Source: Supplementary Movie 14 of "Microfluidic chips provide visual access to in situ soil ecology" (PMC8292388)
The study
The authors connect transparent silicone (PDMS) and glass chips, with pore spaces about 7 µm high, to natural soil and watch how fungi, bacteria and protists enter, and how pore filling, pore shape and fungal hyphae relate to their spread.

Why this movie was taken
It belongs to a set of image sequences following single diamond-shaped widenings (140 µm wide, joined by 10 µm channels) in chips that started air-filled. Lawn soil was placed at the chip entrance in the laboratory (listed as Experiment 3; the on-screen label says only "Microbial succession, Air"). Soil was normally watered weekly; extra water was added before day 28 and watering was stopped for days 29 to 36. Bright-field, single panel, unlabelled natural community, no fluorescent markers. The printed clock runs from 8d to 41d; stills are held for many frames and intervals may be uneven. The black scale bar has no printed length; judged from the widening's width it is about 10 µm.

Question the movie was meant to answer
What enters this initially air-filled pore, when, and how do its contents change over time?

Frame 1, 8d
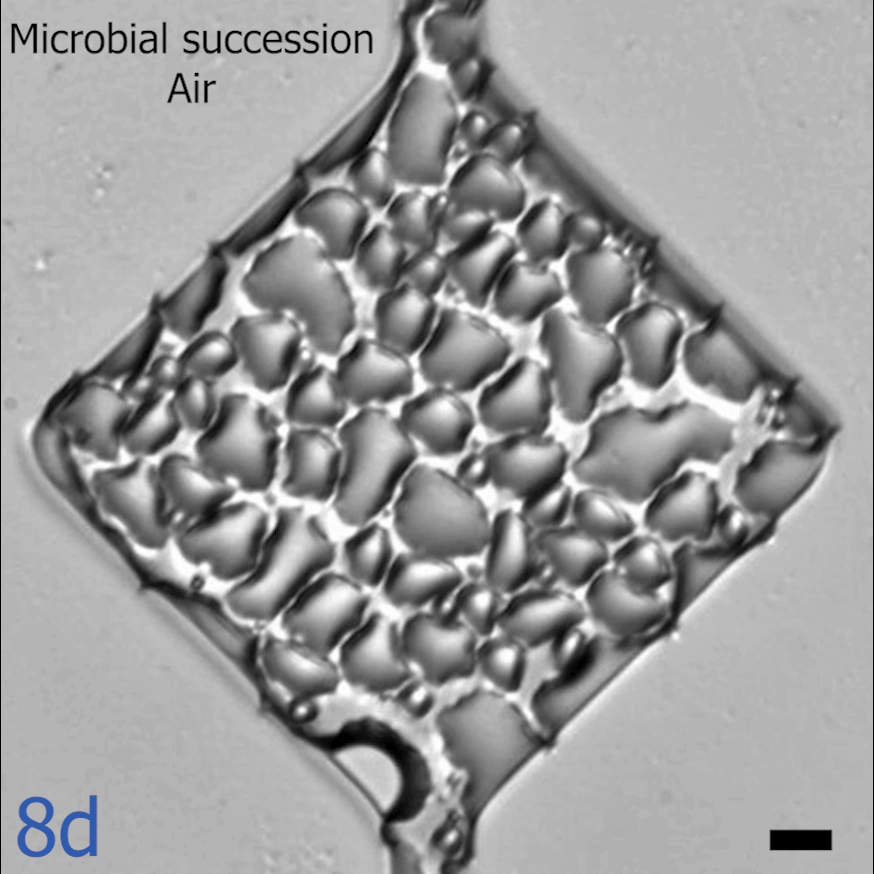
The system is a single artificial soil pore, a 7 µm high widening joined to its neighbours by narrow channels and ultimately to lawn soil that carries fungi, bacteria and protists. Water decides who can enter. Bacteria and protists swim or crawl only in liquid, so an air-filled pore largely shuts them out, whereas filamentous fungi can extend hyphae across air gaps, drawing water and nutrients from behind the tip. In other soil work, hyphae also carry liquid films along which bacteria travel. The movie asks which organisms arrive here, whether water comes before or with them, and how the community then changes through wetting and drought.

At day 8 the pore appears to be still mostly air-filled but humid. The cell-like bodies packing it are most likely condensed water droplets: their sizes vary widely, their outlines are irregular and pinned, and they contain no nucleus, vacuole or granules. Wedges of liquid seem to line the side walls, and the strongly dark-rimmed arc near one channel mouth is probably a curved air–water meniscus. No hypha crosses the pore, and no protist is recognisable. Tiny specks between droplets could be bacteria, spores or smaller droplets; a still cannot tell. The habitat is damp, but its water is split into isolated islands.

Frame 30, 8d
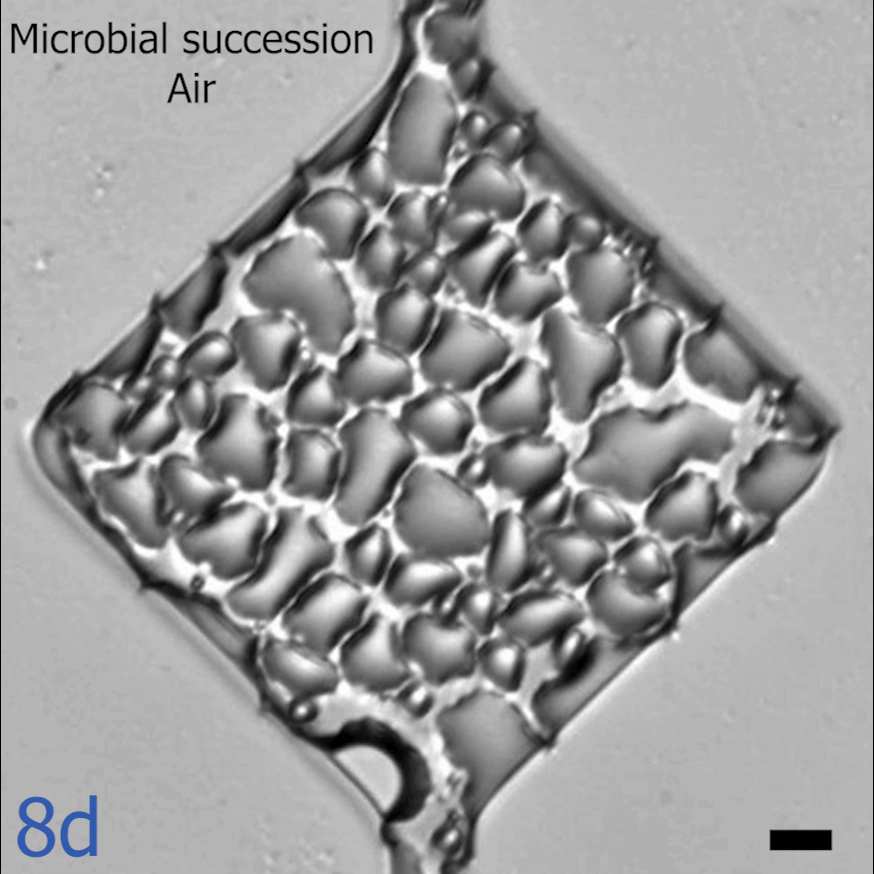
The pore's contents have not changed: the clock still reads day 8, and every droplet, wall wedge and the curved meniscus near the channel mouth keeps the same outline. This is most likely one still held on screen, so it represents no elapsed biological time. The lack of movement therefore cannot tell us whether the droplets are stable or whether the tiny specks between them are motile bacteria, resting spores or inert droplets.

The state to compare against later remains a damp, probably mostly air-filled pore with its water in separate islands, and no recognisable hypha or protist. The next informative change would be droplets merging into continuous liquid, which would open a swimming route, or a hypha arriving before that happens.

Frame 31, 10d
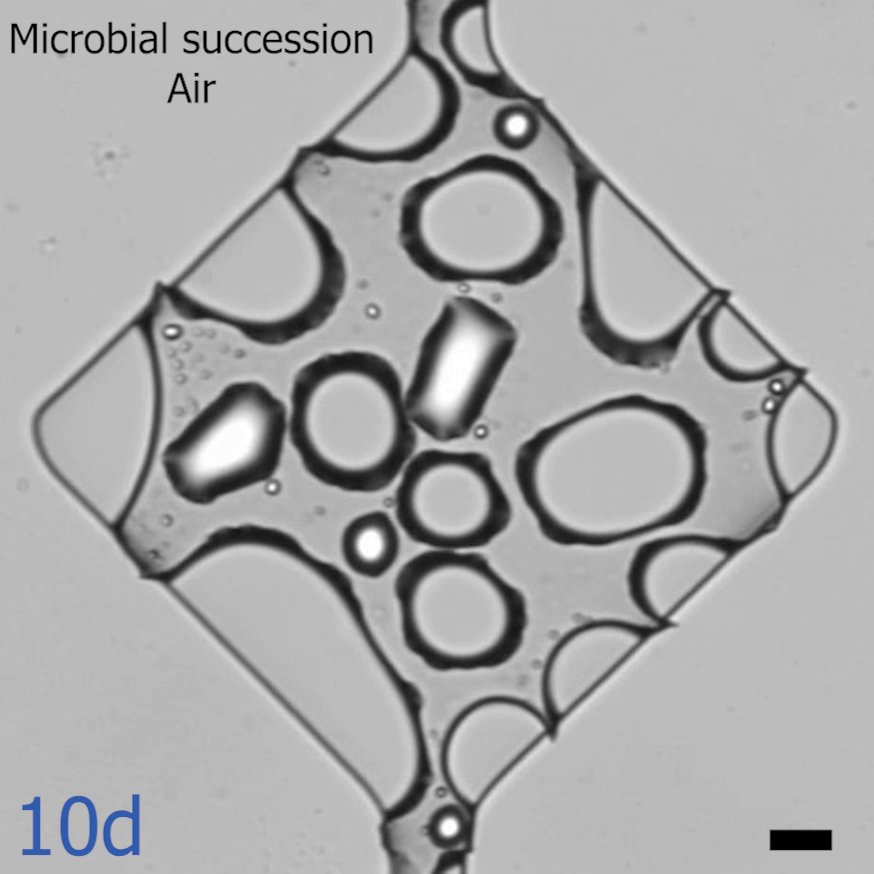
The pore is getting wetter, but its water is still disconnected: between days 8 and 10 dozens of small droplets gave way to a few large bodies, mostly rounded islands and wall-bound pockets. Merging is the likely cause, perhaps helped by further condensation, although neither process was caught in the act. Flat-centred, dark-rimmed islands are probably water columns spanning floor to ceiling, while the bright-centred ones are lower drops acting as lenses. The phase around them is most likely air. The reverse, air bubbles in water, is less likely because the silicone wall fades to a thin line beside the pockets, as expected where water touches it.

The arc near the channel mouth on day 8 may have been an early full-height pocket, since a larger one now occupies that wall. Each pocket could hold swimming cells, but air still separates them. No hypha or protist is recognisable, so this is physical wetting before visible colonisation; bacteria remain unresolved among the tiny specks, many probably dew.

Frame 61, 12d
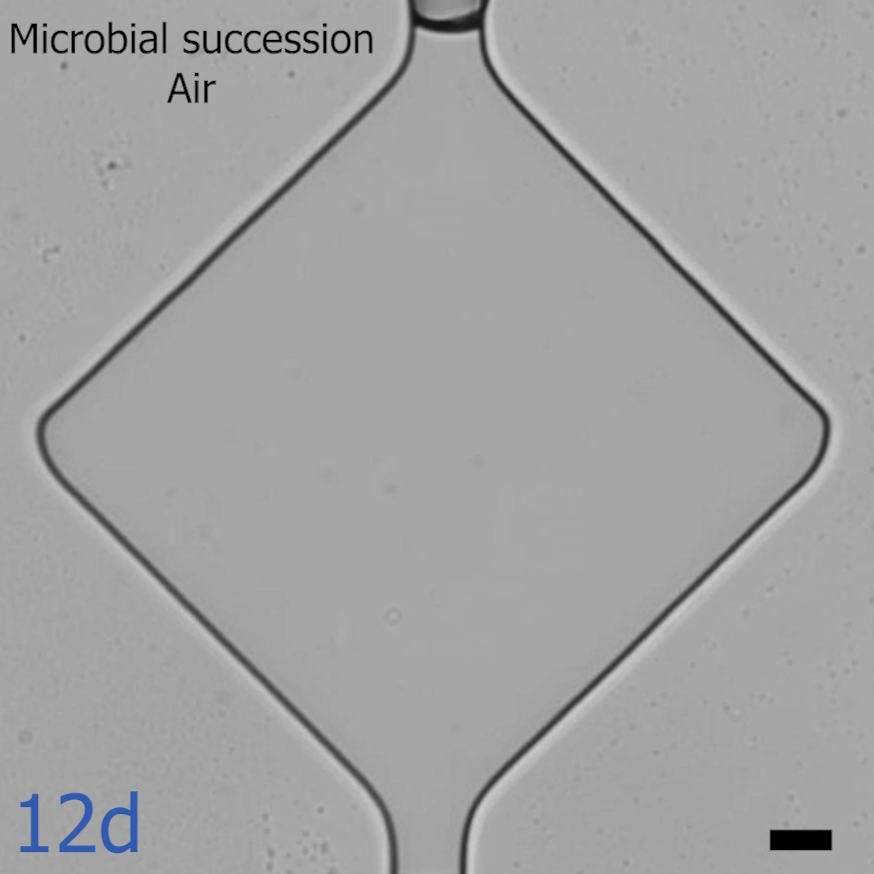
The pore has most likely flooded: between days 10 and 12 its separate water islands gave way to one continuous liquid body. The side walls are now slim and even all round, much as they were beside the day 10 pockets. The only curved interface sits in one connecting channel, probably where remaining air meets the new water. Complete drying could also clear the islands, but air against silicone should give heavier, darker walls, as seen only beyond that interface. The filling itself was not recorded. Capillary inflow or further condensation and merging may have supplied the water, with displaced air escaping along channels or through the gas-permeable silicone.

For microbes, the barrier of air inside this pore is probably gone, so cells arriving through the open channel mouth could swim across, while air in the other channel may still block that route. No hypha or protist is recognisable, and the few faint specks cannot be identified as bacteria. Here water seems to have come before visible colonists, rather than being brought by a hypha.

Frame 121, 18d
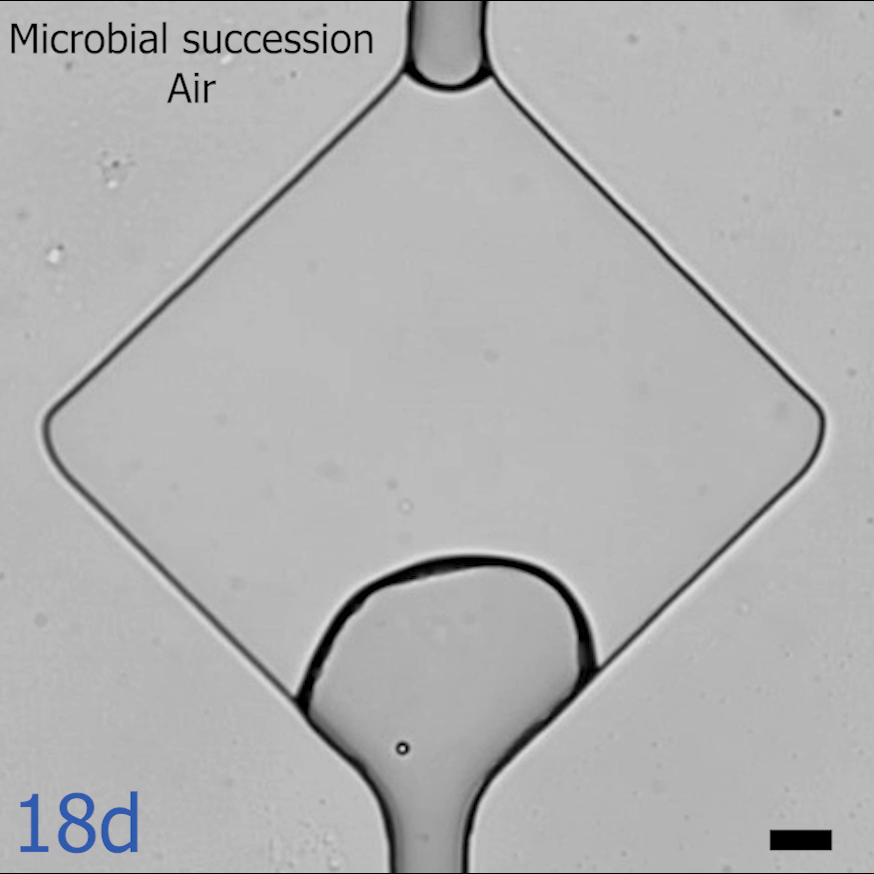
The pore is now losing water and air is moving back in, so the swimming route that opened by day 12 has probably closed. By day 14 an air pocket had pushed in from the previously water-filled channel, and the meniscus in the opposite channel had advanced to that channel's mouth. The silicone wall is heavy and shaded only beside this air and stays thin elsewhere, which supports the day 12 reading of flooding. Evaporation through the vapour-permeable silicone or drainage toward drier soil between waterings may have drawn the air in. From day 14 to 18 the large front kept advancing, but on one side only: one flank stayed put, probably pinned, while the opposite shoulder moved roughly 7 to 10 µm into the water and its wall contact slid a few micrometres. Water was therefore still being lost, slowly and unevenly.

Most of the pore remains wet, but as an island plugged by air at both ends, where hyphae would have the advantage over swimmers. The new sphere inside the pocket, about 2.5 µm wide, is probably a droplet, though a spore is possible. No hypha or protist is recognisable.

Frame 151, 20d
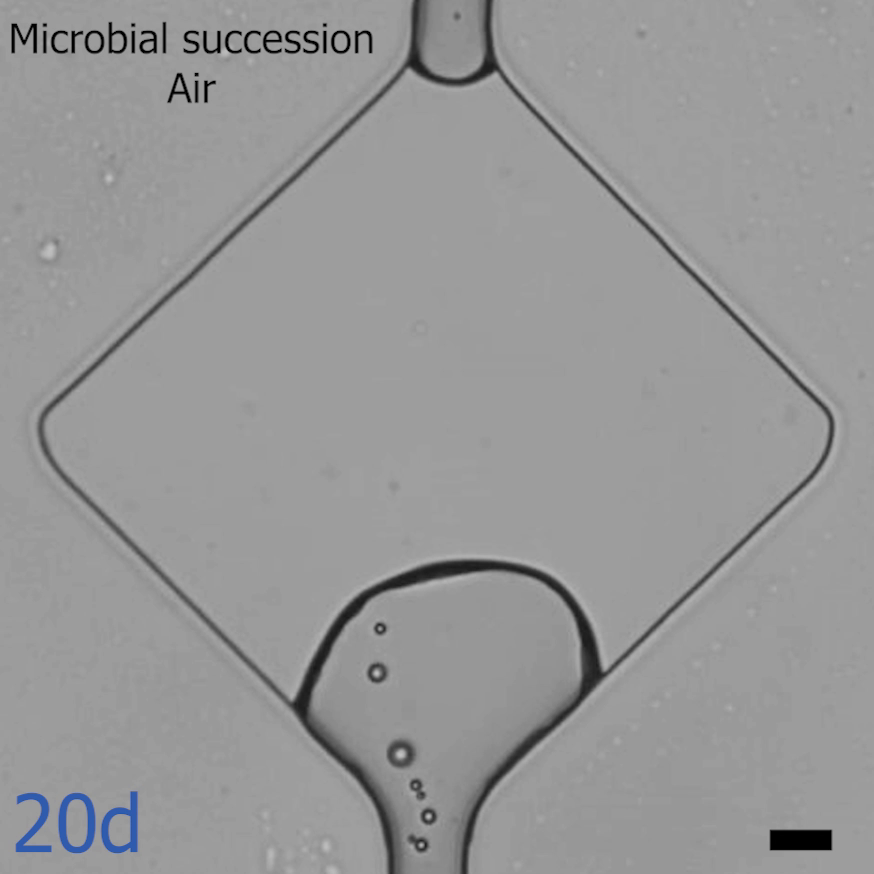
The air pocket is most likely collecting condensation again, while the water around it has stopped retreating. Where a single sphere sat on day 18, a loose chain of about eight round bodies now runs from the channel into the pocket. The body at the original site is roughly twice as wide, about 5 µm. Growth in place, smooth outlines and varied sizes suit droplets fed by humid air. Fungal spores or yeast could also swell or multiply, but none shows a bud, germ tube or internal structure, so this is not secure evidence of colonisation.

The line-like arrangement suggests that droplets formed preferentially along a surface trace, such as a residue or scratch, or an unresolved filament. No hypha is visible to support the last option. Both menisci have kept their positions, which supports pinning or near balance with the humid air. The pore therefore remains plugged by air at both ends, and the water shows no recognisable protist or bacterial growth.

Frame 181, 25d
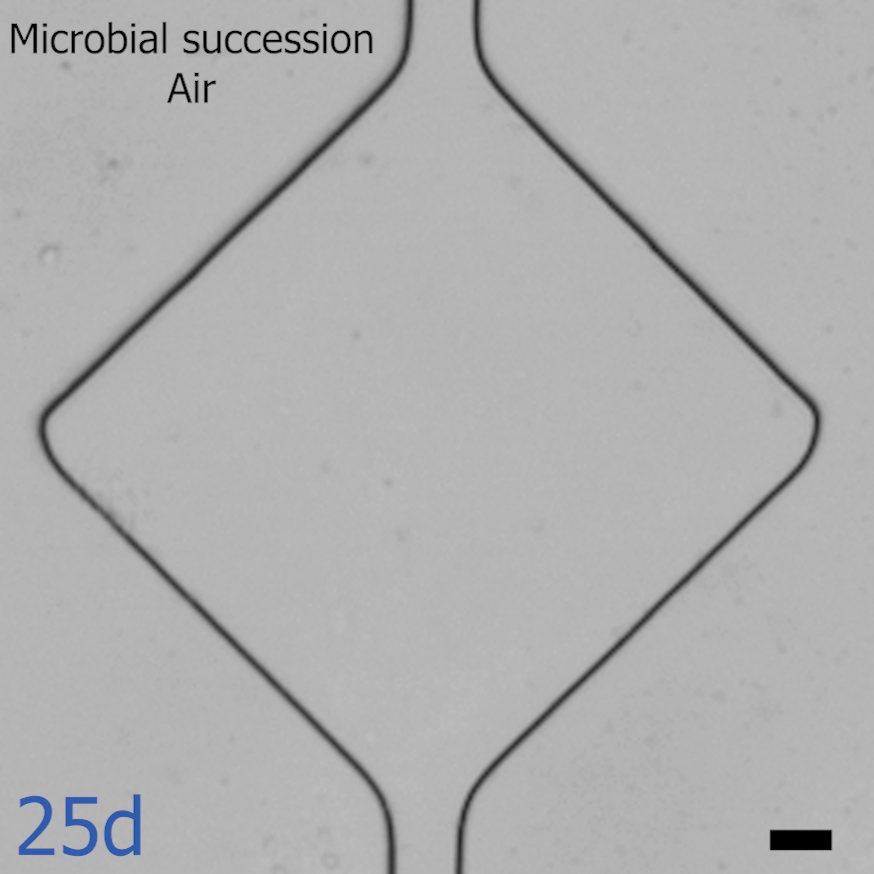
The pore has flooded again, this time at both ends, reopening a swimming route through its two channels. Between days 20 and 25 both menisci, the air pocket and its droplets disappeared, leaving an even wall outline into each channel mouth. Complete drying is unlikely: on day 20 the air-filled channels looked clearly shaded against the surrounding silicone, but on day 25 that shading is gone from both. The slightly darker walls are probably a focus effect. Extra watering may have pushed water in from the soil, with trapped air escaping or dissolving through the silicone, but the filling was not recorded.

The round bodies vanished without leaving cells or a filament along their line, which favours droplets absorbed by the incoming water, although spores could have been washed away. Several faint specks sit where they did on day 20, so they are probably fixed marks rather than swimmers. One new feature may be biological: a faint, rough smudge about 10 to 20 µm long on the wall beside one side corner, which was smooth on day 20. It could be a first small group of bacteria or a scrap of debris; the soft image cannot decide. No hypha or protist is recognisable.

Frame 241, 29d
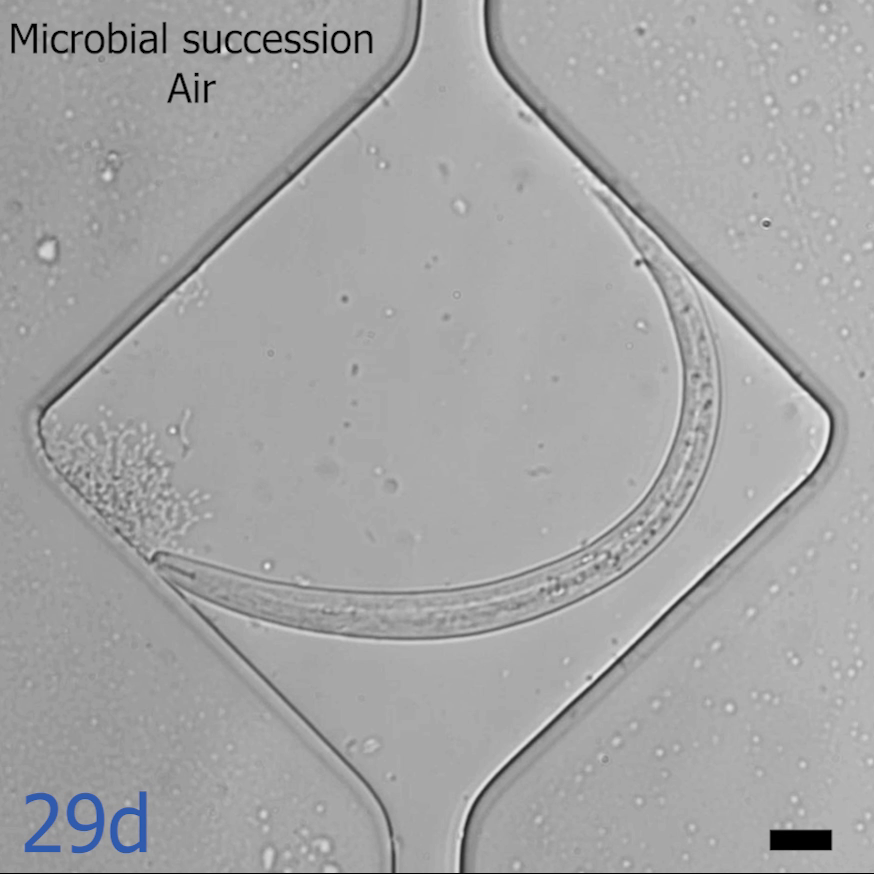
The flooded pore now has inhabitants: by day 28 a nematode and a probable bacterial colony are present. The worm is small, about 165 by 8 µm, probably a juvenile, and wide enough to span the 7 µm pore from floor to ceiling. It lay almost straight with its blunt head toward one channel and its rear in the other. By day 29 a similar worm, probably the same one, is bent across the pore with its head beside the colony. A swelling about 33 µm behind the head on day 28 is probably a pharyngeal bulb, part of the feeding pump, and granules farther back are probably gut or stored lipid. The mouthpart on day 29 is a single straight line about 6 µm long that ends in a knob. It could be a narrow mouth tube, fitting a bacterial feeder, or a stylet; Aphelenchoides, in a family that includes fungal feeders, has a delicate stylet with knob-like swellings ahead of a rounded bulb (PMC11206008). Its diet is therefore open, and feeding is not visible.

The colony of roughly micrometre-sized cells clings to the side corner where a faint smudge lay on day 25, probably its beginning. It looks slightly broader on day 29, with frayed edges, though sharper focus contributes, and a small new patch has appeared on the adjoining wall. A nematode without any meniscus around it agrees with the flooding. No hypha is visible here, so the colonists may have arrived through the water alone, although hyphae outside the view could have helped.

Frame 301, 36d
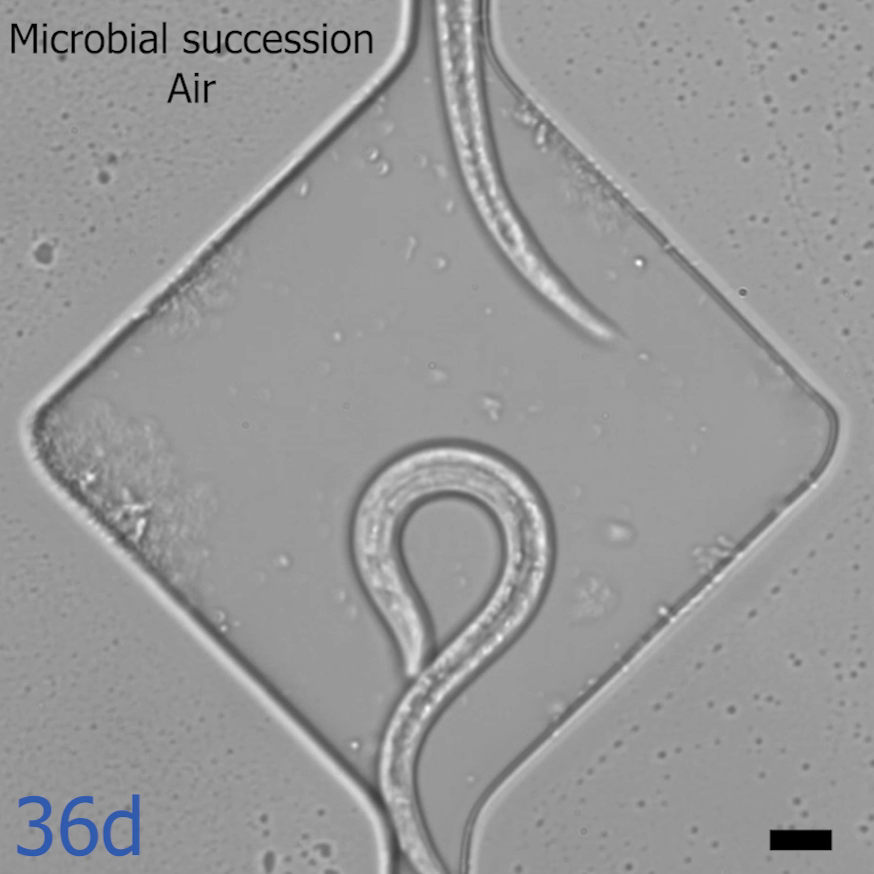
The pore now holds at least two nematodes at once and has stayed flooded through the watering stop: no meniscus rims the worms or blocks either channel. On day 32 one body enters from each channel, and the two touch mid-pore. Both seem to lie tail inward. The ends inside the pore taper narrowly and turn granular within about 25 µm, as the rear of a worm does, whereas a clearer stretch with a bulb-like body, probably the pharynx, lies near each channel mouth. The tip buried in the corner colony is therefore probably a tail, so this still shows contact with the bacteria but not grazing. On day 36 one worm is folded into a hairpin; its end against its own flank is blunt with a long granule-poor stretch behind it, so it is probably a head. The other's tapered tail trails from the opposite channel, so it may be leaving. Such bends show flexible, probably living bodies, but stills days apart cannot show crawling or which worm was seen on day 29.

Bacteria probably continue to spread. The small wall patch from day 29 is larger by day 32, another appears on the opposite wall, and day 36 adds clusters elsewhere. Worms may have carried cells on their bodies, and nematodes are known to move soil bacteria (PMC12542687), though swimming or wall growth could suffice. The corner colony persists, but softer focus prevents a fair comparison of its size.

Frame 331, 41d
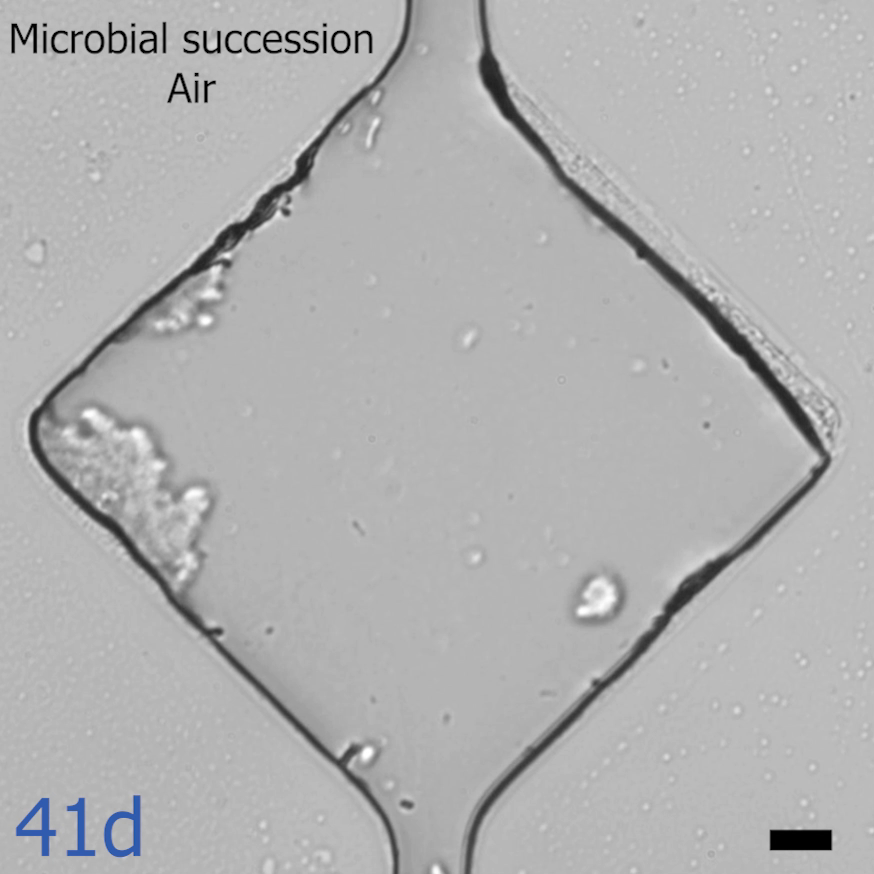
The pore has most likely drained and filled with air, ending the flooded phase that let the nematodes in. Heavy, dark edges now line almost the whole pore, and both channels again show the shading of air. Along one wall, a dark meniscus cuts across the corner and leaves the wall behind it faint, so a wedge of water up to about 5 µm wide remains there. Drying probably followed the watering stop with a delay, as water evaporated through the silicone or was drawn back toward the soil.

Both nematodes are gone and no carcass remains, so they probably left before or with the retreating water. The bacterial patches stayed: the corner colony, a wall patch and a small free cluster keep their places but are now compact and sharply edged. Their sticky matrix has probably collapsed under drying and surface tension, though air also raises contrast. The water wedge lies along the wall that carried another patch on days 32 and 36. Its granules are probably partly that patch, but they now extend along most of the wall, so cells may also have been swept or grown there, in a last wet refuge. Whether any cells survive cannot be seen, and no hypha is recognisable.

